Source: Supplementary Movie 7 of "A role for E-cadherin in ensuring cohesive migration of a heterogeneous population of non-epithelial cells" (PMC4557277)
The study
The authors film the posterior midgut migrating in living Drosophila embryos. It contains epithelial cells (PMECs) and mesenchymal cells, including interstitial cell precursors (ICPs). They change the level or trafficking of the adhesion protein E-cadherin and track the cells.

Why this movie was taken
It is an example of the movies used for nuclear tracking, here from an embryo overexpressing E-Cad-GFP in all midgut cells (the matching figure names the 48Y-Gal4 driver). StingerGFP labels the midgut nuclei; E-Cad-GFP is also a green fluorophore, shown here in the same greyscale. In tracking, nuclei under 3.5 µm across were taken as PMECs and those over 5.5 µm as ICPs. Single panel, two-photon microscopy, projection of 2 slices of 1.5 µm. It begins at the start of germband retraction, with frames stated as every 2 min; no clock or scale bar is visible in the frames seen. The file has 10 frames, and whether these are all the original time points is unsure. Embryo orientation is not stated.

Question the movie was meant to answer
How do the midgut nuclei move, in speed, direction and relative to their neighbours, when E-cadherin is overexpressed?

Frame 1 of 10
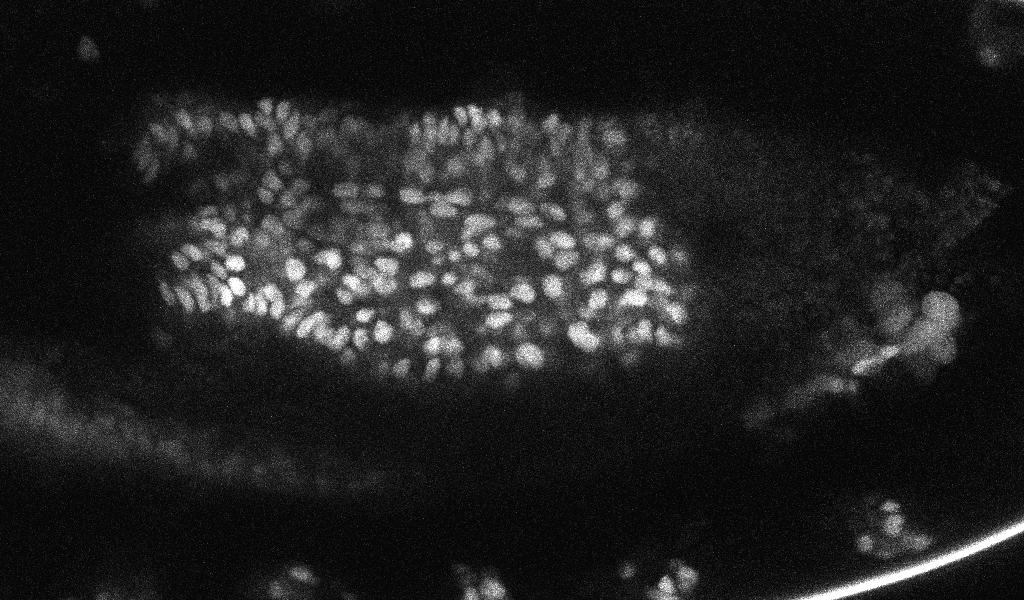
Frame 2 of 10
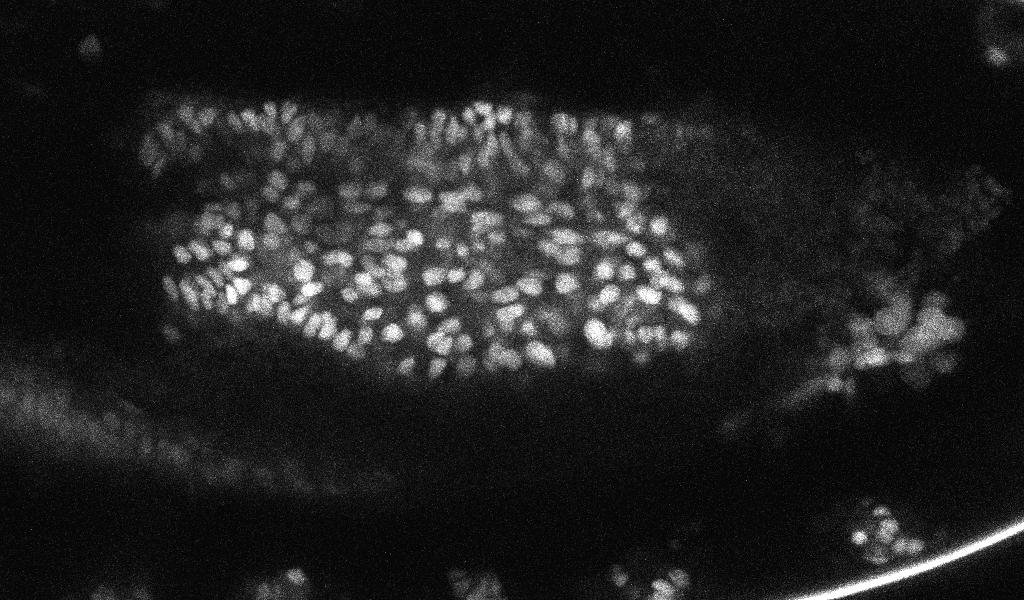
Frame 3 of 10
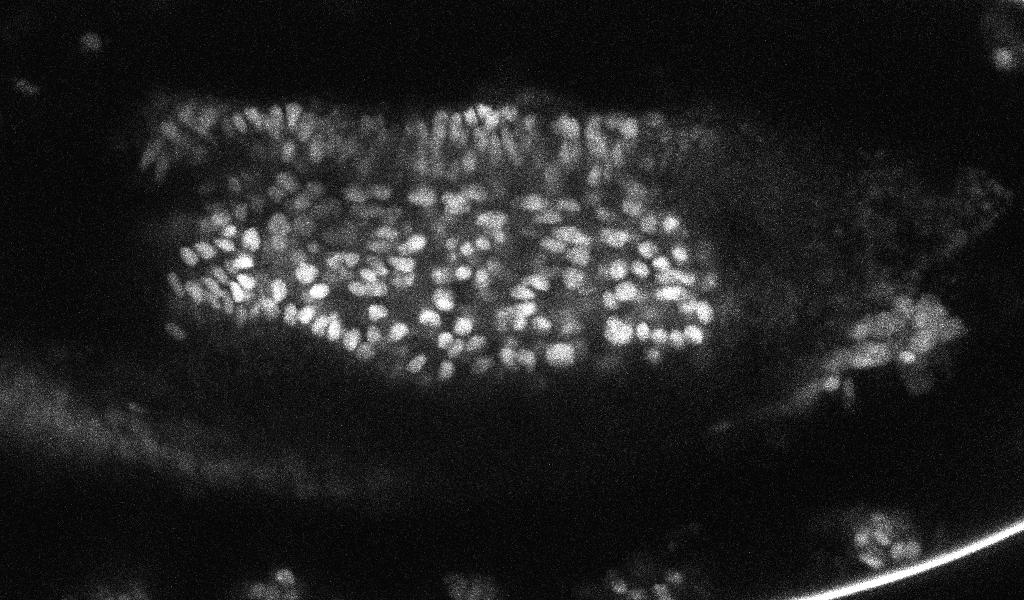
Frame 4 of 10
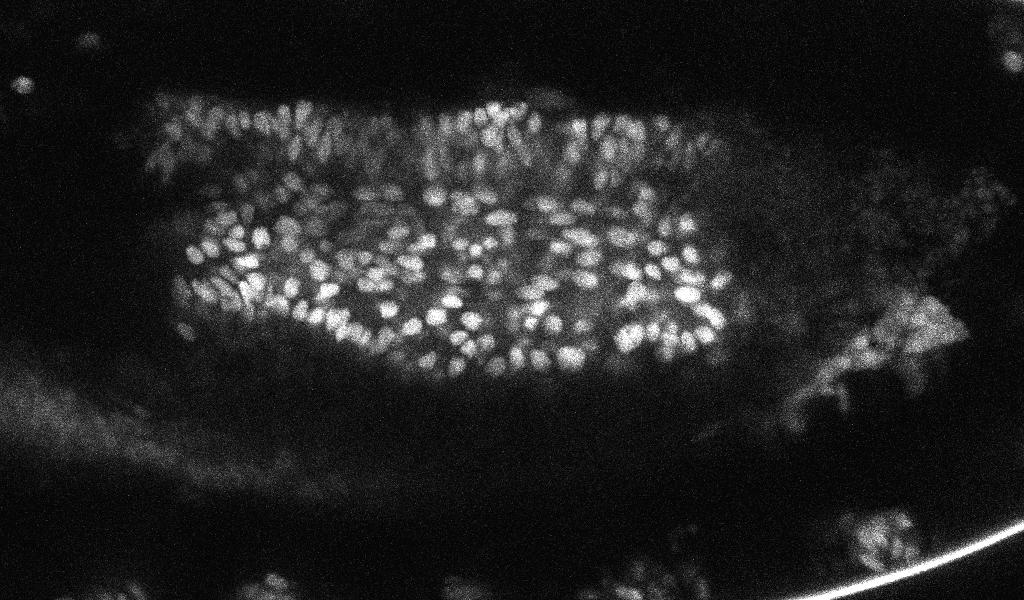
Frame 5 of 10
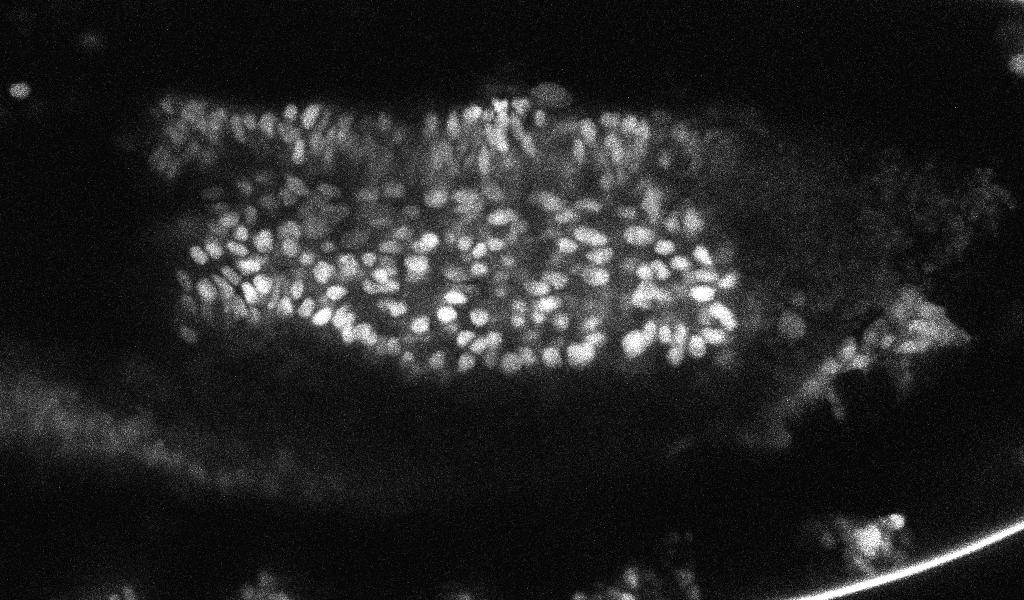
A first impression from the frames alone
A fine process from cells ahead reaches back toward and beneath the advancing PMG. Frames: the near end of the strand is a fine, tapering line that moves toward and slightly under the PMG front in frames 1-5, while the PMG advances the other way. It then dims, the thicker strand body stays, and the front nearly abuts it by frames 9-10. The approach is therefore mutual. The notes report the strand sliding back, but not a tapered tip that may extend independently. Inference: cells ahead may send a protrusion or bridge toward the PMG that offers a path, a cue or an anchor. Alternatively, the strand is unrelated tissue (hemocytes, mesoderm or stretched surface cells) carried by retraction or crossing the thin slab.

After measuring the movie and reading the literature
"Process" is probably separate bodies streaming past midgut
The thin thread that seemed to reach back toward the advancing fly midgut looks like a few separate faint spots leaving a strand of labelled cells, probably gut-muscle precursors already known to travel along this route, although no marker in the movie proves what they are.

Untestable here: what the cells are, how deep they lie, whether they touch the posterior midgut (PMG), and why they move. No marker or full-depth stack exists, and surrounding tissue is unlabelled.

The first reader saw a thin tapering line leave a strand ahead of the PMG, slide under its front and dim, and suggested a protrusion offering a path, cue or anchor. The motion is real: the front moves right at about 10 pixels per frame while the feature moves left, and the egg edge is still.

A single process is unlikely. Three spots leave the strand and follow similar paths at 23-27 pixels per frame, about 3 um/min on an inferred scale. Between spot and strand the signal falls to the brighter flanking background or lower in 11 of 13 spot-frames; frame 1 and one frame of the third spot are exceptions. The minimum never reaches the darker flank, so a very dim link is possible.

Linking is only moderately secure. An automatic constant-velocity search found an 8-frame leftward run, matching the second spot, which shuffled frames reached in 1 of 100 trials. With a tighter tolerance the result was not significant (7 of 100). The first and third spots rest on judgement.

Labelled cells lie ahead of the PMG in 4 of 4 other nuclear movies, with clear chains of nuclei in 3, so E-Cad overexpression is not needed for the strand. A stream of departing spots was clearly seen by eye in 0 of those 4.

The paper's Fig. 3a,c shows bilateral GFP-positive cells ahead of the PMG in control and overexpressing embryos, without comment. Supplementary Fig. 6a shows visceral mesoderm curving round the PMG. These fit caudal visceral mesoderm, which forms bilateral clusters at germband retraction and moves anteriorly over visceral mesoderm (PMC3174947), as spindle-shaped cells, past a "posterior turn". On this inferred geometry, the apparent mutual approach is a bend in one route.

Against this: the authors say 48Y targets PMG cells specifically, I found no paper placing it in these cells, and macrophage speeds overlap. Passive carriage and a dim process remain possible. Nothing measured supports guidance or anchoring.

Decisive test: full-depth imaging of the same genotype with CVM (HLH54F or 5053A) and macrophage markers. Nothing new is established; most likely a known cell movement seen through a thin slice.

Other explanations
1. Macrophages. Published speeds of about 2-3.6 um/min near the germband match ours, so speed cannot exclude them. Against: bilateral ordered rows; driver reported as midgut. About 15%.
2. Passive carriage by germband retraction, or stretched tissue sliding through the slab. Against: spots move about 23 px/frame left, the strand's side spur only a few px/frame left (by eye), the lower-left band 0-6 px/frame right. Local flow unmeasured. About 15%.
3. One protrusion with moving swellings and a shaft too dim to see. For: partial bridge in f1 and C f9, minima always above the darker side. Against: 11 of 13 dips to background level, later spots on the same path. About 10-15%.
4. Guide, cue or anchor for the PMG: not testable here; no contact visible and no course change examined or shown. Under 3%.
5. Drift or repeated frames: excluded by a still egg edge and frame differences of 16-20. The authors' macro could shift frames before tracking, but the still egg edge shows no net shift here.
Rivals overlap (identity and movement cause are separate questions), so they do not sum to 100%.

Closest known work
Nearest: PMC3174947 (opened passages): CVM splits into two bilateral clusters at the onset of germband retraction and migrates anteriorly over visceral mesoderm with protrusions. Same: timing, place, shape. Differs: CVM drivers, no E-Cad overexpression.
PMC11165717 (opened passages): CVM moves along the PMG, then the trunk visceral mesoderm, with a 'posterior turn' at stage 12.
PMC4169254 (opened passages): spindle-shaped longitudinal founders migrating at early stage 12.
PMC8735623 (opened passages): macrophage speeds, nearest rival.
PMC4557277: source.
Left as new: nothing established; only an unexplained label in cells ahead of the PMG with a driver described as PMG-specific.

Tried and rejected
One continuous process: disfavoured, 11 of 13 dips to background level, not excluded. Automatic linking: passes at 12 px (1 of 100 shuffles), fails at 8 px (7 of 100). Drift and repeated frames: rejected. Local tissue flow: not measurable. Excluding macrophages by speed: failed. Published 48Y expression in CVM or hemocytes: none found. Actin movie: uninformative.

